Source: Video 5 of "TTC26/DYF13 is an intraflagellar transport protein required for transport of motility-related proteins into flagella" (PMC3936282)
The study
The authors ask what TTC26/DYF13, a protein conserved in ciliated organisms, does in cilia and flagella, using cultured mouse cells, zebrafish embryos and the single-celled green alga Chlamydomonas reinhardtii, which moves with a pair of flagella.

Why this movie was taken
It is part of the description of the alga's dyf13 mutant, which carries a one-base deletion causing a frameshift early in the DYF13 gene. It shows one live dyf13 cell in a single panel, labelled "dyf13" at lower left. A wild-type cell was filmed the same way in a separate movie. Imaging is differential interference contrast (DIC, transmitted light) on an inverted microscope with a high-speed camera; there is no fluorescent marker, and grey levels do not report any molecule. Images were collected at 1000 frames per second, so 1 ms per frame, for 0.16 s in total (160 frames); normal playback is 20 frames per second, 1/50 of real speed. No scale bar is visible and the pixel size is not stated.

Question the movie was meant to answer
How do the flagella move, and how does the cell swim, when DYF13 is mutated?

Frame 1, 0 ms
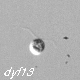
This is a single Chlamydomonas cell, a walled alga that swims with two flagella rooted side by side at its anterior end. In each flagellum, dynein motors slide the microtubule doublets of the axoneme against one another, and structural constraints turn the sliding into bends. From other work, wild-type cells usually swim a breaststroke at about 50-60 beats per second: both flagella sweep back nearly straight, then return curled close to the body. At 1 ms per frame, one such beat would fill roughly 17-20 frames. Flagella are built and maintained by intraflagellar transport (IFT), with which DYF13 has been linked, so its loss could affect length, cargo delivery, or the beat through missing motility components. The movie tests the last of these in a living mutant.

The dyf13 cell has assembled both flagella. They spread to either side of the anterior end in roughly mirror-image postures, each with an outer portion angled back, as expected during a breaststroke. The clearer one spans about one body diameter; the other is fainter, probably partly out of focus, so its true length is uncertain. The bends suggest active axonemes, but one frame cannot show stroke direction, frequency, coordination or swimming.

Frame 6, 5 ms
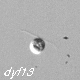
The dyf13 cell is making an effective (power) stroke with both flagella, so its axonemal dyneins can still produce a coordinated breaststroke. Over 5 ms the inner part of each flagellum swings rearward. The clearer one turns by roughly 15-20°, and its bend moves toward the tip and flattens, leaving the flagellum nearly straight. The fainter one also swings back as its sharp bend opens into a shallow curve. Straightening lets a flagellum push more water rearward, and the body responds by advancing about one-twentieth of its diameter toward the anterior end, against stationary debris. At this scale drag overwhelms inertia, so the advance reflects thrust made at that moment.

The sweep is steady but modest. A wild-type flagellum would usually cover most of its power stroke in a similar time, so this beat is probably slow. A full cycle is needed to separate low frequency from a merely slow phase.

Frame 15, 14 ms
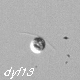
The dyf13 cell is still in the same effective stroke, now at least 14 ms long, which strengthens the case for a slow beat; a wild-type cell would usually be well into recovery by now. Both flagella keep swinging rearward without reversing, but the clearer one turns only about 10-15° in 9 ms, more slowly than before, and takes on a shallow arc as its outer part bends back. The fainter flagellum loses its outer bend by about 10 ms and then sweeps back nearly straight. The body gains only about another twentieth of its diameter, consistent with weak thrust from slow flagella.

Bends still travel and the two sides stay broadly coordinated, so beat control seems largely preserved. Sliding is probably underpowered, perhaps from too few dynein arms. In other Chlamydomonas mutants, outer-arm loss lowers frequency and inner-arm loss mainly reduces bend amplitude. Motion cannot identify the missing part, and the recovery stroke is still unseen.

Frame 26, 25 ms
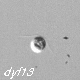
The dyf13 cell is near the end of its effective stroke, with both flagella still moving rearward and no recovery stroke yet. This stroke has lasted at least 25 ms, longer than a usual wild-type cycle. This beat must therefore run below 40 per second, and lower once recovery is added, so the slowness is more than a slow phase.

The inner part of the clearer flagellum turns about 20° in 11 ms while its outer part turns much less, so its arc flattens by about 20 ms. The fainter flagellum swings about 15° further back, its inner part now lying close to the cell wall and its tip trailing outward. The bases now lead the tips, probably because basal bending continues while drag holds the outer parts back. The body gains another twentieth of its diameter with little rotation, so thrust stays small but fairly balanced.

Weak sliding from missing dyneins remains plausible, but faulty dynein regulation would also fit.

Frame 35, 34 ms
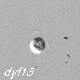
The dyf13 cell has switched from effective to recovery stroke. By 28 ms the clearer flagellum makes a reverse bend near its base. This grows into a peak ahead of the anterior end by 31 ms and a rounded arch by 34 ms, while the outer part is drawn in and fades, probably leaving focus. Such a reversal probably means active sliding has shifted to doublets on the opposite side of the axoneme, so the mutant can still switch its dyneins. The fainter flagellum follows a few milliseconds later, its inner part lifting off the cell wall as its tip is pulled in, so synchrony is approximate.

After about 30 ms the body slips back about one-twentieth of its diameter, undoing part of its gain, as expected when flagella are pushed forward through viscous fluid.

The unfinished cycle already exceeds 34 ms, putting this beat below 30 per second. Recovery bending looks quicker than the preceding sweep, so the slowing may not be uniform across the cycle.

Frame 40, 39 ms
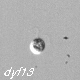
The dyf13 cell is carrying its recovery stroke forward, with the reverse bend travelling from base toward tip. In the clearer flagellum the arch rises from just under half to nearly two-thirds of a body diameter ahead of the anterior end. By 39 ms its inner part points forward, nearly straight, with the outer part hooked over. Dynein switching probably still spreads along the axoneme in order, so the mutant keeps the basic recovery waveform. The fainter flagellum is drawing its outer part in along the cell side while its bend swells beside the anterior end, a posture the clearer one passed roughly 5 ms earlier.

The body slips back another twentieth of its diameter, so recovery has now cancelled much of the small forward gain.

The clearer flagellum has recovered this far in about 11 ms, against at least 28 ms for its effective stroke, supporting uneven slowing. It has not yet regained its starting posture, putting this beat below about 26 per second.

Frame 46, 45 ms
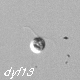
The dyf13 cell has finished recovery and begun a new effective stroke. From about 39-40 ms the inner part of the clearer flagellum swings outward and rearward by about 35-40°, while the outer hook unfolds and its bend moves toward the tip. New basal bending thus begins before the recovery bend has left the axoneme. The fainter flagellum extends to the side, its outer part trailing, and also sweeps rearward by 45 ms, so both restart within a few milliseconds.

The body moves forward by roughly one-sixteenth of its diameter, regaining ground as thrust returns.

The clearer flagellum is now close to the posture described at 0 ms, giving a cycle of roughly 45 ms, or about 22 beats per second, under half the usual wild-type rate. The stroke opens at about 6-7° per ms, well above the 1-2° per ms of the earlier mid-stroke sweep. Slowing is therefore greatest after the opening phase, where sliding is probably too weak against drag or switching to recovery is delayed.

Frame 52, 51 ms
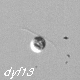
The dyf13 cell is pushing on with its second effective stroke, and the stroke is already losing speed. The inner part of the clearer flagellum swings rearward by about 20° in 6 ms, but most of that comes by about 48 ms. The turn then falls from roughly 5-6° to about 1° per ms, as the bend creeps toward the tip and leaves a longer straight segment. The fainter flagellum swings back by a similar amount, its bend opening into a shallow arc with the outer part trailing.

This resembles the first stroke's posture and pace, so the slow sweep is probably a repeating feature of the mutant's beat. Slowing sets in within about 8 ms of the stroke's start, earlier than the last note implied. An unfolded flagellum moving broadside meets more drag, so dynein force probably limits the sweep here, although faulty dynein control remains possible.

The body advances by about one-twentieth of its diameter with little rotation, so thrust stays balanced but small.

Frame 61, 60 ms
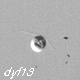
The dyf13 cell is still in its second effective stroke, about 20 ms after it began, with no recovery bend yet. The inner part of the clearer flagellum turns rearward by about 15-20° in 9 ms, a steady rate near 2° per ms, so the stroke has settled into a slow sweep rather than continuing to slow as the last interval suggested. Its distal bend flattens out toward the tip by about 58 ms, and the base now slightly leads the outer part, as expected if basal bending pulls an elastic shaft against drag. The fainter flagellum swings back about as far, losing its arc and becoming nearly straight.

This straightening resembles the first stroke at 10-14 ms, which supports a repeating cycle of about 45 ms. The mutant's beat thus looks slow but regular, rather than erratic. Reduced dynein drive would fit the steady sweep, although altered regulation could produce it too. The body gains roughly another twentieth of its diameter with little rotation, so thrust remains small and balanced.

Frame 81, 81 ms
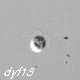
The dyf13 cell has completed its second effective stroke and switched both flagella into recovery, so the slow beat repeats. Until about 73 ms the clearer flagellum swings rearward by another 15° or so, roughly 1-1.5° per ms, with its tip lagging behind the base, while the fainter one closes in along the cell side. By 77 ms a reverse bend bulges ahead of the anterior end in the clearer flagellum. The fainter one lifts off the wall at about the same time, without the lag seen in the first recovery. By 81 ms the first has become a rounded arch with its outer part drawn in.

These recovery postures recur about 46-47 ms after their first appearance, supporting a beat of about 21-22 per second. The effective stroke takes about 33 ms of that, so dynein switching looks regular while the sweep is slow. Weak dynein drive fits, but delayed switching could also prolong it.

The body gains only about one-twentieth of its diameter by 74 ms, then slips back about one-fifteenth as recovery begins, more than it gained over this interval.

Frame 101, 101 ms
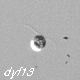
The dyf13 cell completes a second recovery and starts a third effective stroke, but this time the two flagella briefly fall out of step. The clearer flagellum raises its arch until the inner part points forward by about 91 ms, a posture last reached near 40 ms, so this effective stroke begins several milliseconds late for a 46 ms beat.

The fainter flagellum first bends away from the cell side, then straightens obliquely rearward by 88-91 ms. It curls back beside the cell at 94 ms and extends sideways by 98 ms. It probably aborted its first recovery and repeated it, or fitted in one short extra beat, though out-of-plane bending could mimic this. In wild-type slips, the trans flagellum (farther from the eyespot) makes faster, smaller beats before rejoining its partner [PMC3973360], so one lapse cannot be blamed on DYF13.

With one flagellum recovering while the other sweeps back, thrust no longer balances. The cell contents rock by roughly 8-10° toward the clearer flagellum's side by 88 ms, then back by 96 ms, while the body drifts slightly rearward.

The clearer flagellum turns rearward at about 6° per ms from 91 to 96 ms, slowing to roughly 2-3° per ms by 101 ms, consistent with weak dynein drive against drag. From 94 ms the body advances about one-fifteenth of its diameter.

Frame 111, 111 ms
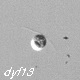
The dyf13 cell is making its third effective stroke with the two flagella back in step, so the lapse during the last recovery was brief. Both sweep steadily rearward and are nearly straight by about 108 ms. In other work, fibres linking the basal bodies and drag-induced motion of the cell help keep the pair in phase. That coupling probably still works here.

The inner part of the clearer flagellum turns about 15° in 10 ms while its outer part barely turns, so the base slightly leads the tip by 111 ms. The fainter one swings back 20-25° at its base as its outer bend opens out. The clearer flagellum straightens about 17 ms after its stroke began, against roughly 18 ms last time. The slow sweep is therefore reproducible, and the extra time in the last cycle came mainly from recovery. Weak dynein drive still fits, but altered regulation is not excluded.

The body advances about one-twentieth of its diameter with little rotation, so thrust is small but balanced again.

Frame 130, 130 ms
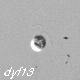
The dyf13 cell finishes its third effective stroke and moves both flagella into recovery. Until about 121 ms the clearer flagellum sweeps rearward at roughly 1.5-2° per ms while the fainter one closes against the cell side. A reverse bend then lifts beside the base of the clearer flagellum, becomes a rounded arch by 127 ms and moves outward by 130 ms. The fainter flagellum lifts off the wall a few milliseconds later.

Recovery starts about 46 ms after its previous start, as it did last time. The late start to this effective stroke was therefore followed by a shorter one (about 30 ms). The rhythm of recovery holds near 21-22 beats per second, probably because dynein switching is preserved despite slow sliding.

The body creeps forward until about 121 ms, then slips back about one-twelfth of its diameter. Its contents turn slightly toward the clearer flagellum's side, as expected if that flagellum's earlier recovery briefly unbalances thrust.

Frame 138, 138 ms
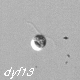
The dyf13 cell completes its third recovery and begins a fourth effective stroke, with the two flagella starting within a few milliseconds of each other. The clearer flagellum's inner part points forward by about 131-133 ms, roughly 11 ms after its reverse bend appeared, as in the first recovery. This posture returned after about 52 ms last time and only 41 ms now, averaging 46-47 ms. This supports a beat near 21-22 per second, with stroke onset varying by several milliseconds.

By 138 ms that inner part has swung about 35° outward, at 6-7° per ms, while its hook unfolds toward the tip. The fast start again shows that bending can be rapid, so slowing probably depends on rising drag or dynein regulation. The fainter flagellum curls beside the cell and unfolds sideways without the earlier repeat, so that lapse was not a fixed feature of its beat.

The body slips back until about 133 ms, then advances about one-fifteenth of its diameter. Its contents turn slightly toward the fainter flagellum's side, reversing the earlier turn, probably because the clearer flagellum pushes first.

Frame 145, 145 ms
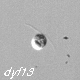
The dyf13 cell is driving both flagella through the early to middle part of its fourth effective stroke, and the fast opening phase has already given way to the slow sweep. The inner part of the clearer flagellum turns rearward by about 15° in 7 ms, falling from nearly 3° per ms to about 1° per ms by 143-145 ms. Its bend shifts toward the tip and flattens, leaving a longer straight segment. Slowing sets in as early as in the second stroke, so it belongs to the regular beat, but this flagellum is about 7° less advanced than it was at the same time after onset. Rising drag on the extended flagellum would explain the slowing if dynein drive is weak, but altered dynein control would also fit.

The fainter flagellum swings roughly 20-25° as its curl opens into a shallow arc. It now lies about 40° further back from the cell axis than its partner, against about 15° at this stage of the second stroke. The two are thus beating together but not as mirror images; a change in tilt could exaggerate the difference.

The body advances only about one twenty-fifth of its diameter with little rotation, so thrust is again small.

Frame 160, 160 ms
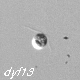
The dyf13 cell is about 27 ms into its fourth effective stroke, and the film ends before recovery. The clearer flagellum is now the slowest it has been at this stage: its inner part turns rearward by only about 10-12° in 15 ms and almost stops after about 152 ms. It is still held obliquely, a posture reached about 20 ms into the third stroke, and its outer part trails. The fainter flagellum keeps moving: it straightens by about 150 ms, then closes against the cell side with its tip trailing, a swing of roughly 15°. By the end it lies about 45° further back from the cell axis than its partner.

Both flagella are still in the same phase, but their progress is unequal. The clearer one is probably stalling against drag or being switched late. A tilt of the cell could add to the difference, and the end of this stroke is not seen, so whether its timing stays regular is unknown.

The body advances about one-twentieth of its diameter. Over the whole 0.16 s it has gained roughly 0.35 diameter, against about 1.9 diameters for the wild-type cell filmed the same way. The mutant thus retains the breaststroke but swims weakly. Missing or poorly regulated dyneins, perhaps from impaired IFT delivery, would explain this, but motion alone cannot separate them, and this is one cell.

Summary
Each flagellum of this dyf13 cell bends when dyneins slide its microtubule doublets. Straight rearward sweeps push the cell forward, and curled recoveries return the flagella with less drag. The cell assembled two flagella, the clearer about one body diameter long or slightly more, and both bend actively. The clearer flagellum was already in an effective stroke at 0 ms, recovered at about 28-40 ms, swept until about 73 ms, recovered until about 91 ms, swept until about 121 ms, recovered until about 132 ms, and was still in its fourth sweep, almost stalled, at 160 ms. Bends travelled from base to tip throughout, so ordered dynein switching is probably preserved. The cycle averaged 46-47 ms, or 21-22 beats per second. Effective strokes opened at roughly 6-7° per ms, then slowed to 1-3°. The partners stayed broadly coordinated, except for a lapse at about 82-98 ms, though the fainter one ran ahead in the last stroke. The body advanced during effective strokes and slipped back during recoveries, gaining only about 0.35 diameter.

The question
The movie answers this clearly for one cell and partly for the mutant. The flagella keep a breaststroke: compare the extended effective strokes at 0, 60 and 111 ms with the arched recovery at 34 ms. The beat is slow, since only about three and a half cycles fit in 160 ms. The wild-type cell filmed the same way beats at about 54-55 per second and advances about 1.9 of its diameters in the same time. Its body moves forward for about 10 ms and slips for about 8 ms per beat, against roughly 26-34 ms and 12-13 ms in the mutant's beats without the lapse. The effective stroke is therefore slowed about threefold and the recovery about one and a half times. Too few dynein arms, poor dynein regulation or reduced delivery by IFT could each cause this; motion alone cannot separate them.

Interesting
1. Slowness does not explain all of the weak swimming. The mutant gains roughly 0.06-0.09 diameter per beat, the wild-type cell about 0.2. Where drag overwhelms inertia, progress per beat depends on the sequence of flagellar shapes, not their speed, so the mutant's stroke shape, reach or coordination probably also differs, unless nearby glass held this cell back. Confidence is good for the measured gap in these two cells, less for the cause. Tracing both genotypes in media of different viscosity, and reactivating demembranated cells with ATP, would test whether dynein drive fails against drag.

2. The two flagella may respond differently to DYF13 loss. The fainter one probably aborted and repeated a recovery, or made one short extra beat, at about 82-98 ms, and it swings further along the cell side than its partner in the last stroke (160 ms). In wild-type slips, the trans flagellum (farther from the eyespot) briefly beats faster and with smaller amplitude while the cis one continues [PMC3973360]. The fainter flagellum could be the trans one, but no eyespot identifies it and tilt could mimic both effects. Confidence is low. Longer recordings with the eyespot identified would help.

3. The cell contents keep nearly the same arrangement, rocking by less than about 10° as thrust becomes unbalanced. Free-swimming wild-type cells roll once or twice per second because their beat is not planar [PMC7617974], so a sixth to a third of a turn might be expected, though a slower beat should roll the cell more slowly. The beat may lack its out-of-plane component, or nearby glass may prevent rolling. Confidence is moderate for little rolling and low for the cause. Three-dimensional tracking far from surfaces would test it.

